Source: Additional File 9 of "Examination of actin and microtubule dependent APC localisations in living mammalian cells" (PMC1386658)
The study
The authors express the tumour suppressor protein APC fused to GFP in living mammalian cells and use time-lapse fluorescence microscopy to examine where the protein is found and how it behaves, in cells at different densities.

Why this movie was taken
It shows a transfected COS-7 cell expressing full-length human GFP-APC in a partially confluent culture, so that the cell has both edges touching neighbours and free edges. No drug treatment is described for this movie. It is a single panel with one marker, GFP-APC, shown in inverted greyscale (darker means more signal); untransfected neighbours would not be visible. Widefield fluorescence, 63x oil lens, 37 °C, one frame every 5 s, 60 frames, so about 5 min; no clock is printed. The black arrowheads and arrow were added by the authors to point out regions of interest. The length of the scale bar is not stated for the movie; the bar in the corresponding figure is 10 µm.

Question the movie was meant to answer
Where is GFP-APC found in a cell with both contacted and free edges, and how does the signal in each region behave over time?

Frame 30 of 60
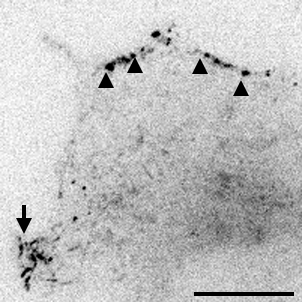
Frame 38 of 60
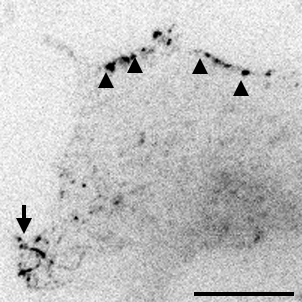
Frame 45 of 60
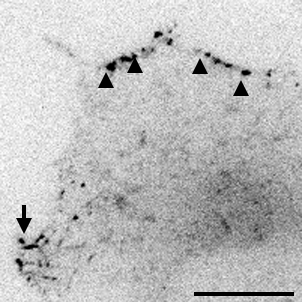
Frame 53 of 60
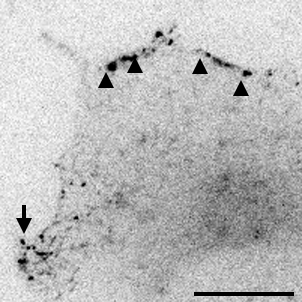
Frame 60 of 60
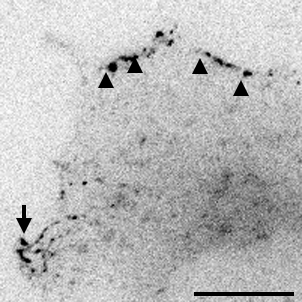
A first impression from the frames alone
The free corner acquires two long-lived tip foci, so it is not entirely a seconds-scale pool. Seen: from about frame 36 one compact GFP-APC focus at the tip, and from about frame 41 a second, are recognisable in every displayed frame to 58. They shift only a few tenths of a µm (if the bar is 10 µm) while the streaks inside are replaced repeatedly. By frame 60 the lower focus is part of a thick curved streak approaching the upper one. Earlier (frames 1-30) the same edge was mostly crossing streaks. My notes contrasted a stable border with a corner remodelled within seconds, and these foci break that contrast. Inference: some APC may pass from microtubule ends to a cortical or adhesion-linked site at the free edge, making border-like puncta without an obvious neighbour. Alternatives are repeated arrival of ends at one capture site, or an unseen neighbour touching the tip. Established: APC at protrusion tips has been linked to microtubule capture and cortical partners.

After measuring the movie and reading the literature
Free cell corner holds minute-scale APC spots
At one free corner of one cell, three spots of the tumour suppressor APC stay almost in place near the edge for about one and a half to two minutes while most streaks around them are replaced. Why they stay could not be tested in this movie.

What cannot be tested comes first. This movie has one marker and one cell. Without tubulin, an adhesion marker, FRAP or drug, it cannot show whether the spots are bound to the cortex or are paused microtubule ends.

APC rides on microtubule ends at free edges and forms fixed dots where cells touch. The paper calls the first pool highly motile and the second essentially immobile. The first reader noticed spots staying put at the free corner.

They are real, in every frame. The upper is followed through frames 37-60 (115 s, shifting about 0.45 µm if the bar is 10 µm), the lower for 90 s, at drifts like the paper's junction dots and partly due to whole-cell movement.

The description needs correcting. There are three foci; the third, the roundest, lasts frames 34-57. The lower is a rod, then a pair, then a bar. The upper descends from a rod present from frame 18, and shorter-lived tip spots occur in frames 1-19.

Two measurements limit the claim. Most border puncta last all 60 frames, longer than any focus. And long tracks are not confined to the outer edge: 16 of 78 interior tracks early, and 11 of 71 late, last 15 frames or more, against 2 of 31 and 11 of 22 at the edge (samples not independent). One corner track, probably an inner spot, lasts 40 frames.

The best-supported explanation is deposition or repeated capture. One of three foci is seen left behind by a shortening streak, and the paper reports such deposition in Figure 4 and file 2. In file 1, each of two corners measured has a spot lasting 54 or 60 frames.

In the nocodazole movie, one other cell, dots remain as streaks vanish and one tip focus is found in all 20 sampled frames over 12.7 min. But it travels about 12 µm with the retracting edge, its displayed integrated signal falls 46% against 28% for the junction region, display scaling is unstable, and resistant microtubules can carry APC. Figure 7 shows this and the text says the clusters "gradually dispersed".

The nearest known work is the source paper itself. Elsewhere, protrusion-tip APC puncta are lost after hours in nocodazole, and protrusion clusters of partner phospho-β-catenin differ from junctions. "Border-like" is therefore not supported.

Verdict: a modest refinement. New here are only lifetimes and shape changes at one corner; the cause is untested.

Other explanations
1. Paused microtubule ends still carrying APC, no transfer to the cortex (about 0.25). For: beads coalesce at paused tips near the membrane (paper); faint streaks join the foci; long-lived interior spots fit it. Against: S10 dots outlast visible streaks, though resistant microtubules are not excluded. Not separable here without tubulin.

2. Repeated arrivals at one site with no retained APC (about 0.1). For: the lower focus keeps changing shape. Against: no 5-s gap in the upper and third foci; the third stays round with little contact at 37-45.

3. Tracking or crowding artefact (about 0.05). For: less crowding late; few long edge tracks early (2 of 31). Against: the same spots are followed by eye frame by frame.

4. Junction-like puncta at an unseen neighbour, or adhesion-linked site (about 0.05). For: neighbours are invisible. Against: foci form and dissolve within minutes, unlike most border puncta; streaks dominate, and the paper saw no dynamic microtubule clusters near junctions. No marker to test adhesion.

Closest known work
NEAREST: PMC1386658 (source, opened). Same construct and cells; cortical deposition, coalescence at paused tips and slow dispersal of free-edge clusters are reported. Left as new: only frame-by-frame lifetimes (90-115 s or more, 3 foci, 1 corner) and the change of shape at a fixed place.

PMC3556124 (2013, passages opened): APC/β-catenin puncta at protrusion tips, lost by 4 h in nocodazole. Differs: fixed cells, no lifetimes in the passages read. Speaks against lasting independence from microtubules.

PMC2994709 (2010, passages opened): APC and phospho-β-catenin clusters at microtubule ends in protrusions; phospho-β-catenin clusters survive calcium removal that dissolves junctional staining. Speaks against junction-like tip foci. Differs: fixed cells.

PMC11617872 (2024, passages opened): APC-KIF2A clusters at the cell edge; APC tracks growing and shrinking ends. Differs: no single-focus lifetimes in the passages read.

PMC3032772 (search opening only): Cdc42-APC at leading edges.
PMC9859758 (search opening only): yeast +TIP body persisting on growing and shrinking ends, an analogy.

Xenopus APC-GFP work cited by the source was not found in the open set, so was not compared.

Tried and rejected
Rejected 'two compact foci': three, the lower one rod-like or double. Rejected a clean onset at frame 36: precursor from frame 18 and tip spots in frames 1-19. Rejected persistence as an outer-edge speciality: early long tracks are commoner inside (16 of 78) than at the edge (2 of 31), and the longest corner track is 40 frames. Intensity-based exchange not attempted: saturated peaks, rising background. Printed arrowheads discarded from junction tracks. Minimum projections and kymographs support persistence but blur drifting foci; over frames 37-60 the fixed-pixel projection is faint. S12 not used as a test.

